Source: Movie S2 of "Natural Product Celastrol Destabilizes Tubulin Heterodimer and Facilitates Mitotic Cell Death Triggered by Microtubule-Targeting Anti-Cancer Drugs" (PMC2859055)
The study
The authors test what Celastrol does to cultured human cells and freshly isolated human blood neutrophils, looking at cell movement, microtubules, mitosis and cell survival.

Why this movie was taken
It is the drug-treated member of a pair; Movie S1 shows fMLP-induced chemotaxis without the drug. Human peripheral blood neutrophils were pre-treated with Celastrol (2 µM for 30 minutes in the matching figure; the movie caption gives no dose) and loaded in the lower chamber of an EZ-taxiscan device. The chemoattractant fMLP (100 nM final) was added to the upper chamber, so its source is at the top. The chip between the chambers is described as 260 µm wide and 4 µm thick. Single view, transmitted light, no fluorescent marker. The Methods state one image every 30 s for 20 min; the file's frame count does not match this exactly, and no clock or scale bar is printed.

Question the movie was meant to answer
How do Celastrol-treated neutrophils behave in an fMLP gradient, in which direction do they move, if at all, and how fast?

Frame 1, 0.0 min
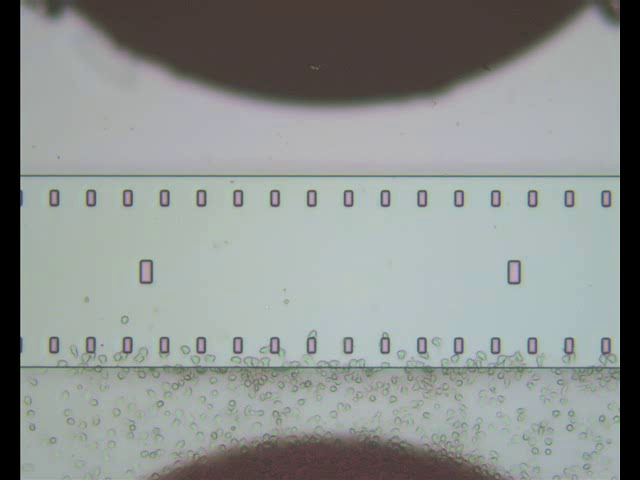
Human neutrophils, drug-treated before loading, are gathered at the entrance to a shallow chip that separates them from the source of fMLP, a formyl peptide that mimics bacterial products. In untreated neutrophils, fMLP binds the Gi-coupled receptor FPR1. Gβγ, PI3K and Rac then drive actin assembly into a leading lamellipod on the up-gradient side, while RhoA and myosin II contract the rear. The cell polarises within a minute or two and typically crawls at 10–20 µm/min. Actin does the propelling, but microtubules matter: in T cells their loss raises RhoA-driven contraction, and depolymerising them has been reported to reduce directional migration in human neutrophils (PMC2808253). A compound that disturbs them, or acts on the actin machinery or signalling, could therefore alter polarity, direction or speed in distinguishable ways.

At this moment the treated cells form a dense band along the chip's lower edge, with many more behind them in the chamber, mostly round. Those just inside the 4 µm gap look broader and irregular, probably because the ceiling flattens them, although some may already be spreading. A few have reached or slightly passed the first row of posts, and one rounded cell lies further in. The rest of the path is almost empty. Loading flow could have placed these cells there, so a single frame cannot show whether any are crawling or sensing the gradient.

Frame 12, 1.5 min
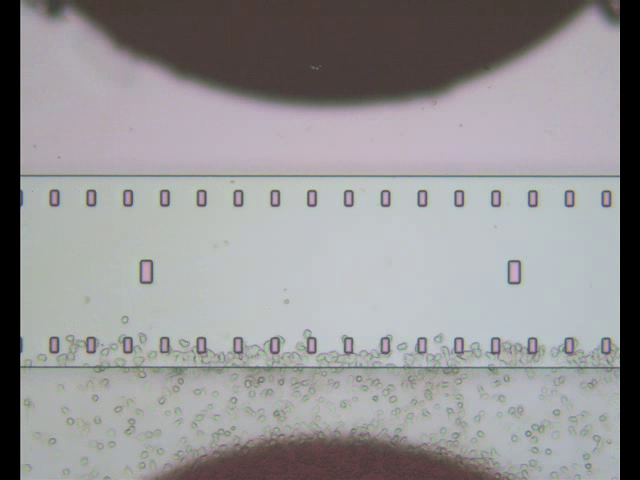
The treated neutrophils are entering the 4 µm gap, with net movement toward the fMLP source, so the drug has not simply frozen them. Over 1.5 minutes the strip between the entrance and the first posts fills with closely packed, irregular cells, while the crowd just behind the entrance thins. In the densest patch, the front advances roughly 15–20 µm (taking the chip as 260 µm across), about 10 µm/min. Squeezing into so low a space probably requires actin-driven protrusion and rear contraction. Many round cells in the chamber stay near their earlier positions and the isolated cell further in has not moved, which argues against strong flow, although slight flow or crowding could help push cells in.

Progress beyond the posts is poor: a few leading cells gain perhaps 10–20 µm, others hardly any, and the path ahead remains almost empty. The fMLP gradient may still be forming, so it is too early to blame Celastrol for this weak advance.

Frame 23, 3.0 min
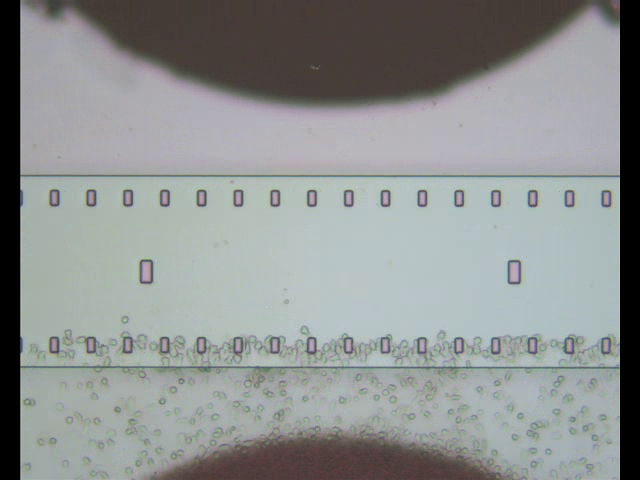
The treated neutrophils are now polarising and crawling as a group. Many cells in the packed strip have changed from irregular outlines to shapes elongated along the fMLP axis, most clearly in the second half of the interval, and the bulk of the band has moved up among the first posts, roughly 15–20 µm or about 10–13 µm/min. Parts of the strip just inside the entrance are emptying behind it. Being pushed by a crowd from behind would not leave such gaps, and the isolated round cell ahead stays put, so active migration now explains this better than flow. Actin protrusion and rear contraction, and probably FPR1 sensing, therefore still work at least partly in these cells.

The earlier front-runners behave differently: the cell leading at the central posts changes shape but gains only a few micrometres, while followers close in. Whether that reflects a drug effect, a weak early gradient or simply less responsive cells remains open.

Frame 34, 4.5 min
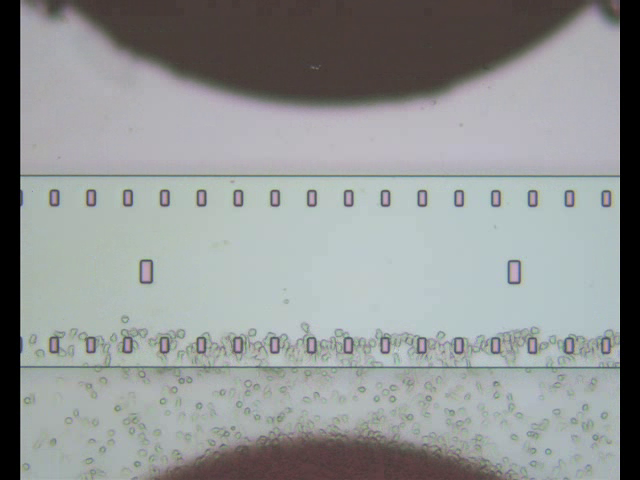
The treated neutrophils are still polarised and active, but their advance is slowing. Most of the front gains only about 5–10 µm in 1.5 minutes, or 3–7 µm/min, compared with about 10 earlier. The clearest progress is to the right of centre, where cells move up past the posts into a loose row and leave a gap behind them, so they are still moving up-gradient under their own power.

The central front-runner lengthens, bends and narrows at one end but gains only about 5 µm. Its actin cortex is therefore still remodelling, yet little of that becomes forward movement. At this stage of the untreated companion movie, the packed row still advances at about 10 µm/min, but isolated cells already far ahead manage only 5–6. Slow leaders are therefore partly normal, perhaps because the gradient is still building; the slowing of the packed row is what differs. Poor adhesion, weak signalling, an unstable front or a rear that fails to contract and release on time could each explain it, and one movie of each kind cannot exclude differences in loading.

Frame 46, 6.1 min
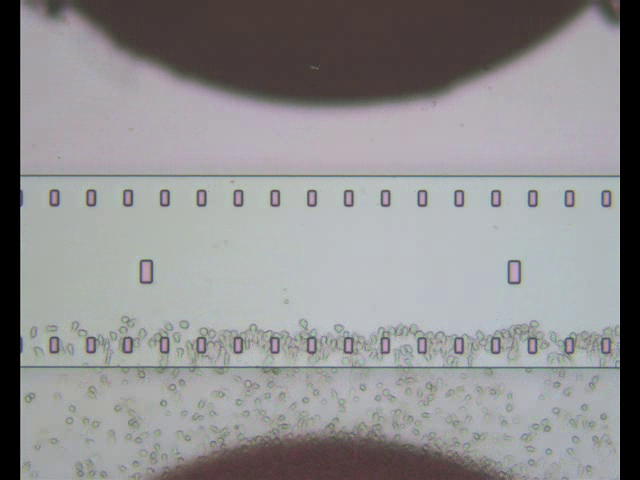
The treated neutrophils still creep up the fMLP gradient, but the front is bunching because followers catch up with stalled leaders. Most of the front gains about 5–10 µm in 1.5 minutes (3–6 µm/min), as before. On the left, where cells are sparser, some advance 10–15 µm, so crowding may account for part of the slowness elsewhere. The central front-runner gains only about 4 µm despite open space ahead.

The round cell that has lain beyond the first posts on the left from the start is close to its neighbours in size, so it is probably a neutrophil. It has stayed about 65 µm in for six minutes, and followers have now drawn level. It may be unresponsive or stuck. Much smaller specks further in, probably debris, are equally still, which argues against bulk flow.

Right of centre, a rounded row has moved up, leaving a clearing behind it that elongated cells are entering. Followers therefore still polarise and migrate. Many leaders look compact, but so do faster leaders in the untreated companion movie, so compactness alone does not mark failing protrusion.

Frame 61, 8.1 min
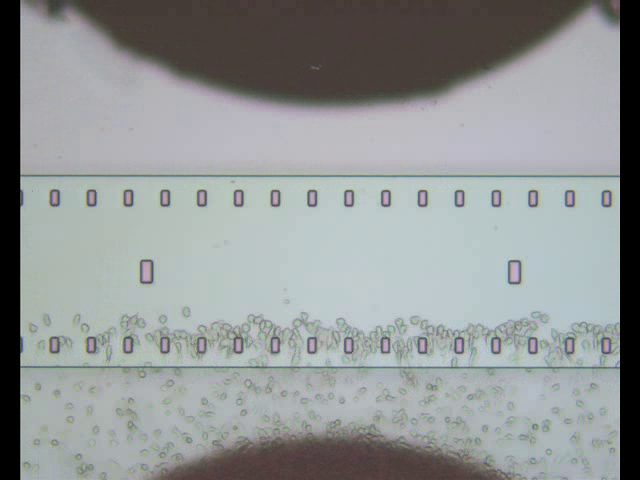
The treated neutrophils keep moving up the fMLP gradient, but slowly: most of the front gains about 5–12 µm in 2 minutes, or 3–6 µm/min. One left-hand leader, with open space ahead, covers roughly 15 µm and the central front-runner about 9 µm, so the leaders are slow rather than fully stalled as I suggested. None clearly turns back, which suggests that direction sensing survives and that speed is the weaker part.

Right of centre, elongated followers cross the clearing and reach the rounded row, which breaks into an uneven edge as a few cells edge ahead. Followers stay stretched along the gradient while most leaders remain compact. In the untreated companion movie at this stage, leaders and followers are both mostly compact and the packed row advances about 10 µm/min. The stretched followers are therefore the unusual form here, and a rear that is slow to contract or let go could both stretch and slow them, though crowding may contribute.

The strip just inside the entrance keeps thinning, because fewer cells enter than move on. Many chamber cells stay round, perhaps because fMLP is weakest there or because they respond poorly.

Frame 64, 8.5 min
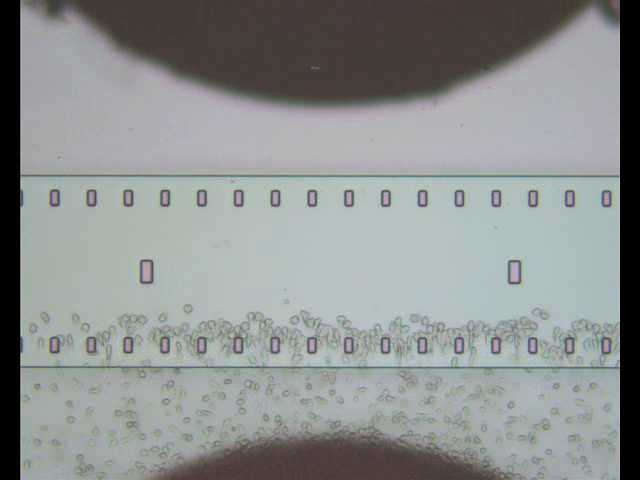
The treated neutrophils hold their slow pace up the fMLP gradient over this half minute, with no front cell turning back. The left-hand leader gains about 4–5 µm, the leading pair on the right about 4 µm, and the central front-runner perhaps 3 µm, or roughly 6–9 µm/min, so these cells are no slower than before. Some cells on the far left, at or just below the same level, shift by a micrometre or less. The change is one recorded step, so any lurch or pause within it is hidden.

Because cells at the same level should experience similar fMLP concentrations, the unevenness probably lies in the cells: how well each sustains its lamellipod, grips the surface, frees its rear or responds to the drug. Followers remain elongated along the gradient and the leaders mostly compact, so nothing here separates unstable protrusion from poor adhesion or slow rear release.

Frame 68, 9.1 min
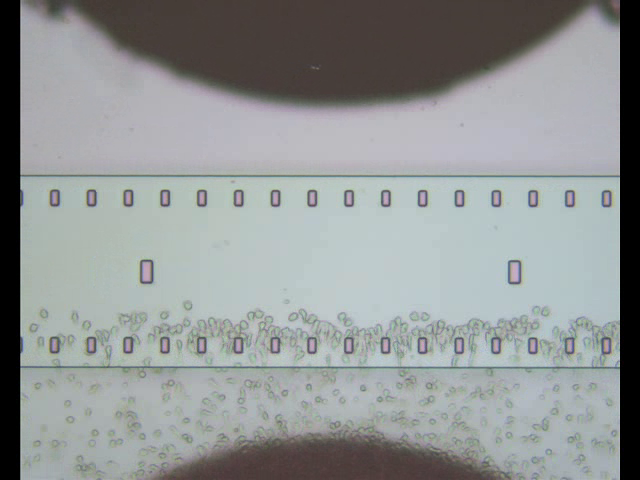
The treated neutrophils keep edging up the fMLP gradient, and the spread in speed between cells persists. The left-hand leader gains another 5–6 µm or so. With the previous short interval that makes about 10 µm in roughly a minute, near the low end for untreated neutrophils in other work. Most other front cells, including the right-hand pair and the loose pair right of centre, gain only about 2–4 µm, and a few on the far left stay almost in place. The same cell outpacing the others in successive intervals suggests lasting differences in motility or drug sensitivity rather than random pausing, although its open path may help.

No front cell clearly reverses, and the open path beyond them stays empty. FPR1 sensing and cell polarity therefore probably still set direction, while converting protrusion into displacement is inefficient in most cells. The movement again comes as one recorded step, so these speeds are rough.

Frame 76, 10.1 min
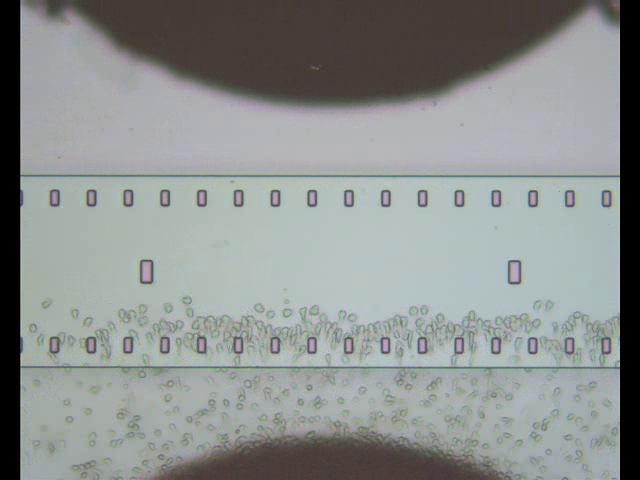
The treated neutrophils continue up the fMLP gradient, and the advance is now shared more widely along the front. Over this minute the leading pair on the right and the loose pair right of centre each gain about 7–8 µm, and much of the packed band behind them creeps up by less. These cells still convert protrusion into displacement, but below the 10–20 µm/min typical of untreated neutrophils in other work.

One earlier inference now looks weaker: the left-hand leader slows to about 6 µm, while a cell on the far left gains roughly 12–14 µm and a close neighbour hardly moves. Speed differences may therefore partly reflect intermittent motility, such as lamellipods stabilising and collapsing, rather than fixed differences in drug sensitivity. These images are too sparse and coarse to resolve that cycle.

Followers remain elongated along the gradient and no leader clearly turns back, so direction sensing probably persists. The front cells are still well short of mid-path.

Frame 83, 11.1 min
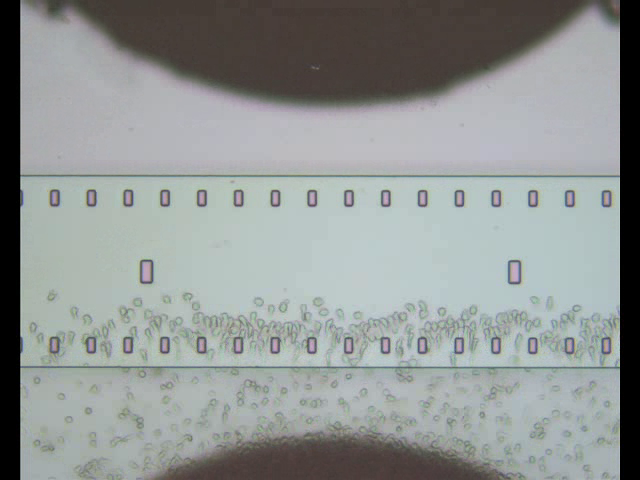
The treated neutrophils keep creeping up the fMLP gradient. Most front cells gain about 5–9 µm in this minute, and a few, including one at the central front and two toward the left, gain about 12 µm. The left-hand leader, earlier the fastest, now adds only about 5 µm. This exchange of fast and slow cells strengthens the case for intermittent motility, probably uneven lamellipod stability or grip, over fixed differences in drug sensitivity.

The right-hand pair advances 5–8 µm while drifting slightly apart, and one cell narrows along the gradient. Its cortex therefore still repolarises at the front, but small sideways deviations do not overturn the up-gradient bias.

Behind them, the packed band loosens unevenly as cells advance at different rates. A small cluster has gathered at the entrance, probably new recruits, although drift in the deeper chamber could have carried them there. The leaders have passed roughly 95–100 µm into the 260 µm path, so the drug has not abolished directed migration.

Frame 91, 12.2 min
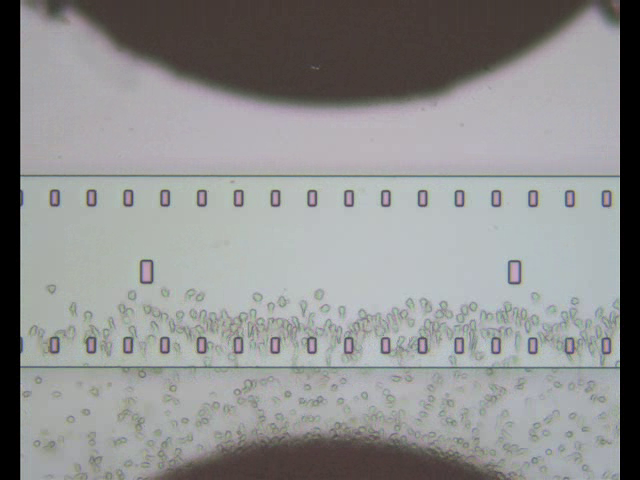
The treated neutrophils continue up the fMLP gradient while new cells join from behind. Much of the small cluster at the entrance right of centre crosses into the gap, reaches the first posts and spreads out, a gain of roughly 15–25 µm, though two of its cells stay in the chamber. Nearby chamber cells shift only a little, so bulk flow is unlikely; these look like actively crawling recruits. Their speed suggests that some treated cells can crawl at rates typical of untreated neutrophils, although squeezing in as a group may help.

The lead changes hands. A cell on the far left, in the sparse region, gains about 9–10 µm to reach roughly 105 µm, overtaking the earlier left-hand leader, which gains only about 5 µm after progressively smaller advances. The central leader gains 8–10 µm, others 5–9 µm.

In the right-hand pair, one cell advances about 5 µm while its narrow partner falls back about 9 µm, its front retracting as the cell rounds up. Here is a reversal at the front, so FPR1 guidance can be overridden briefly, probably when a leading lamellipod collapses.

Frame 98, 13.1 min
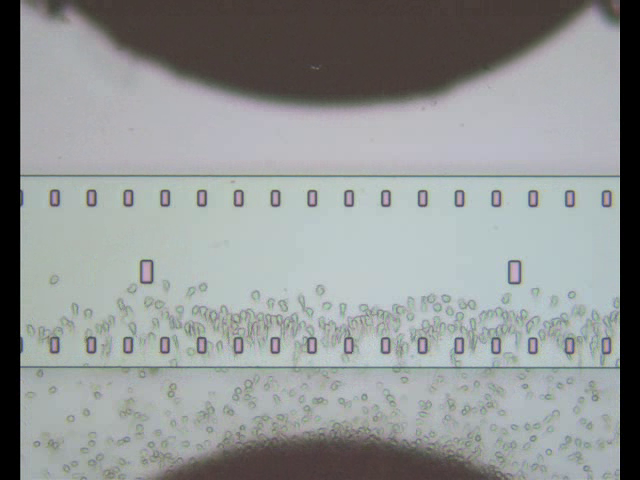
The treated neutrophils are still climbing the fMLP gradient, with uneven progress from cell to cell. In just under a minute the far-left leader gains about 12 µm, reaching nearly 120 µm into the path; it has moved steadily, at around 10 µm/min, for several minutes. The cell that led before it, left of centre, gains only about 3 µm, while its close neighbour, which started just behind, gains about 13 µm and passes it. They should meet nearly the same fMLP concentration, so differing protrusion, grip or rear release explains this better than gradient strength. That former leader has slowed steadily, so FPR1 desensitisation remains possible in some cells, but the far-left leader shows it is not general.

The central front-runner gains about 7 µm. In the right-hand pair, the partner that fell back repolarises and regains about 12 µm, so its reversal was brief. Near the centre, a cell beside a small stationary particle stops and loses a few micrometres.

Behind the front, elongated followers keep leaving the first posts, and a few recruits cross the entrance on the right. Directional bias persists, although less than half the path is crossed.

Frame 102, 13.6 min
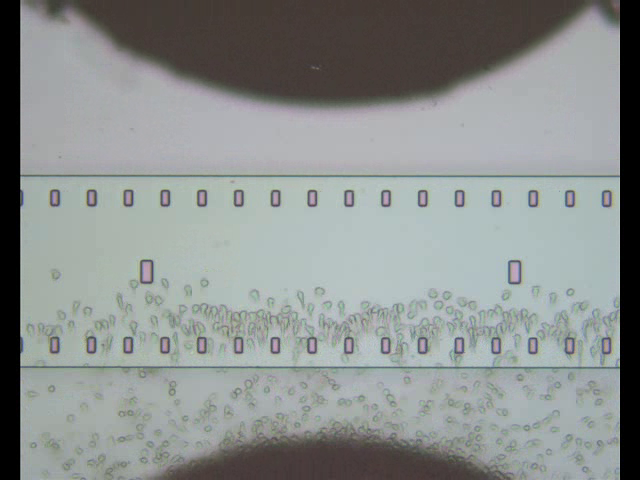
The treated neutrophils inch further up the fMLP gradient, and the front again divides into cells that move and cells that pause. The left-hand leader gains about 7 µm, reaching roughly 125 µm, close to mid-path. Two cells left of centre and one in the loose row right of centre gain about 6–8 µm, but most other front cells move only 2–5 µm. The central front-runner, which gained about 7 µm in the previous interval, makes no headway and becomes more compact. Its leading protrusion may have collapsed or retracted, a pause that fits the intermittent motility proposed earlier.

A second central cell, beside the small particle, goes further: it falls back about 6 µm and turns broadside to the gradient, so its front has clearly retracted. Contact with the particle may have disturbed its lamellipod, though nothing here shows uptake.

On the right, one leader narrows toward the rear and appears to trail a short tail, so front–rear polarity persists in that cell. A tail could mean slow rear release as well as normal myosin-driven retraction, and these images cannot separate the two.

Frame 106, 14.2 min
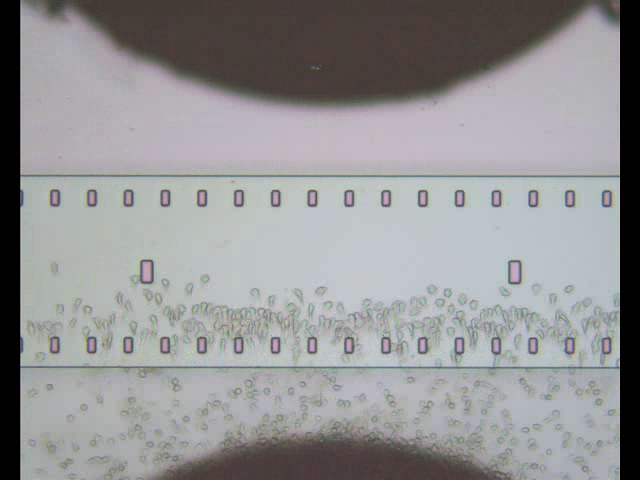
The treated neutrophils keep climbing the fMLP gradient in uneven steps, and the first has now just passed mid-path. The left-hand leader gains about 10 µm, reaching roughly 135 µm, and changes from a rounded shape to one narrowed along the gradient, so this cell can still polarise and crawl well after entering. Most other front cells gain only about 3–7 µm. The central front-runner adds perhaps 2 µm and stays compact, so its pause continues, and another cell beside the left-hand large post hardly moves.

Next to the right-hand large post, a leader swings its long axis across the gradient while advancing about 5 µm. Its cortex is still remodelling, but its front is probably poorly stabilised. Such turning could come from microtubule disturbance, contact with the post or ordinary wandering, and one cell cannot separate these. No leader clearly reverses, so direction sensing still appears stronger than sustained propulsion, although the movement is again one recorded step.

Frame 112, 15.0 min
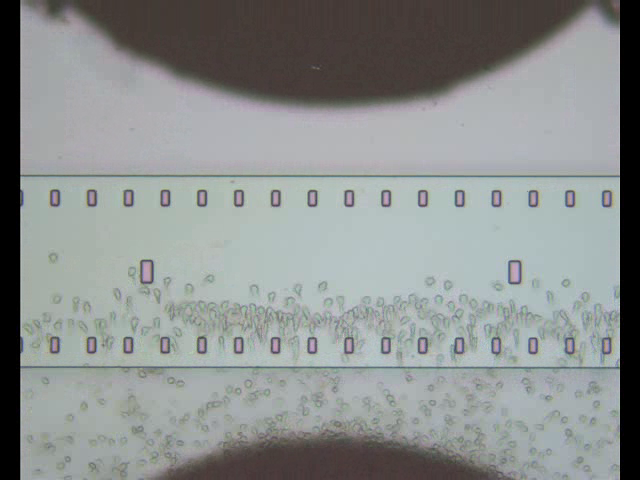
The treated neutrophils keep climbing the fMLP gradient. The compact central front-runner, which had paused, adds roughly 5 µm, so it has restarted. The cell to the right of the left-hand large post, also nearly still before, gains only about 3 µm. Cells that were already moving do better: one left of that post gains about 11 µm, and the loose pair right of centre 11–12 µm. The left-hand leader covers about 14 µm, reaching nearly 150 µm, and rounds up again, so it gets within the 10–20 µm/min typical of untreated cells even though its elongated shape does not last. Some cells therefore stop and restart while others keep a steadier pace, as expected if protrusion, grip or rear release fails from time to time.

Steering is less tidy than speed. The leader near the right-hand large post moves about as far sideways as up-gradient, and a cell well to the right of the left-hand post shifts about 6 µm sideways with almost no gain. Their fronts may be poorly stabilised, though ordinary wandering would look the same. No leader clearly reverses, and most of the packed followers remain elongated along the gradient, so the directional bias holds.

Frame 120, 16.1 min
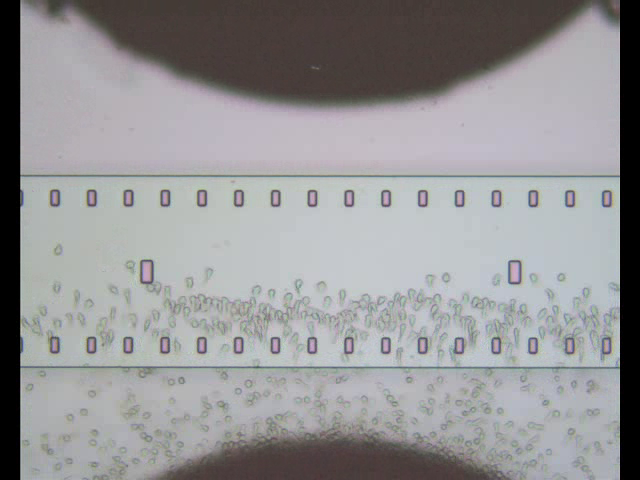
The treated neutrophils keep climbing the fMLP gradient, still stopping and starting individually. In just over a minute the left-hand leader gains about 10 µm, reaching roughly 160 µm, while drifting some 7 µm sideways and narrowing again, so this cell can repolarise after rounding up. The cell left of the left-hand large post adds about 9 µm. In the loose pair right of centre, one gains about 9 µm but its neighbour only 2–3 µm, although both recently made 11–12 µm; local fMLP can hardly explain that, so unstable protrusion, grip or rear release remains likelier.

The leader near the right-hand large post now advances about 9 µm with little sideways movement, so its earlier turn was temporary and is weak evidence for a lasting steering defect. Just right of the left-hand post, however, a front cell reverses: it falls back about 12 µm, in two successive steps, until it is among its neighbours. It had open space ahead, so crowding did not block it; its front probably collapsed and the cell lost its hold on direction for a while.

Behind them, the packed band creeps up by less, and its many elongated, tapering followers still show front–rear polarity.

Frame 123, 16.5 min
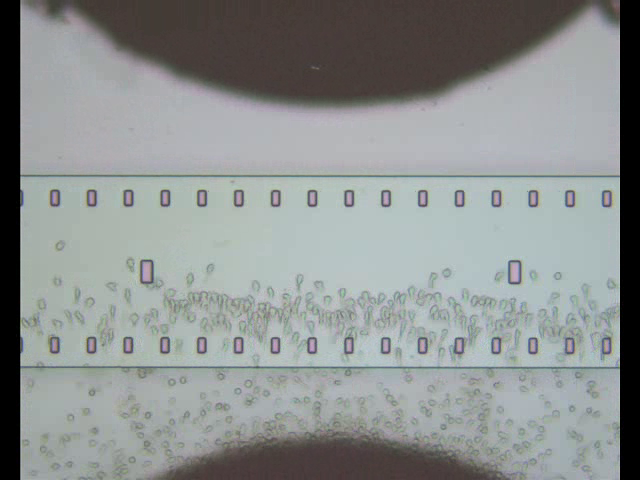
The treated neutrophils advance only slightly up the fMLP gradient, and pausing and moving cells still sit side by side. The left-hand leader gains about 6 µm, reaching roughly 165 µm, and becomes broader and more oval. The cell left of the left-hand large post gains only about 2 µm. The loose pair right of centre has swapped roles: the cell that had nearly stalled stays in place but grows a longer, narrower rear, while its neighbour moves up another 6 µm and stays compact. The stretched cell's rear may be releasing poorly, although an ordinary tail would look similar.

Near the centre the lead passes to a different cell. A narrow-tailed neighbour gains about 5–6 µm and pulls clear of the compact former front-runner, which shifts about 4 µm sideways with little gain. The tailed cell is moving, so a tail does not by itself prevent advance.

The cell that fell back beside the left-hand post has not yet recovered and slips a little further among its neighbours. No other leader clearly reverses, so directional bias still outlasts steady propulsion. The change is one recorded step, so it says little about speed within the interval.

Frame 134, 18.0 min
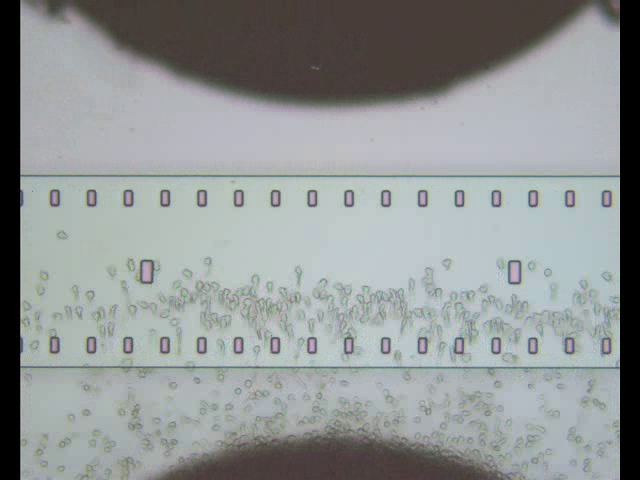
The treated neutrophils keep climbing the fMLP gradient, and some crawl close to the untreated pace. The left-hand leader gains about 14 µm (roughly 9 µm/min), reaching about 180 µm. The upper cell of the loose pair right of centre also gains about 14 µm, and a cell climbs some 20 µm along the right side of the left-hand large post. Yet the cell on that post's other side makes no headway over 1.5 minutes, which again fits intermittent protrusion, grip or rear release. The cell that fell back near this post has turned up-gradient again and regains about 10 µm.

The tailed cell now leading at the centre gains roughly 10 µm, so it moves while clearly polarised. Right of the right-hand large post, a compact round cell shifts about 13 µm sideways but only 5 µm up-gradient, as if crawling diagonally.

Behind them, the packed band breaks into looser groups, many cells trailing thin tails. Such stretched cells are far less common in the untreated companion movie, which makes slow rear release a better guess than ordinary uropods, though the cells here are also more crowded.

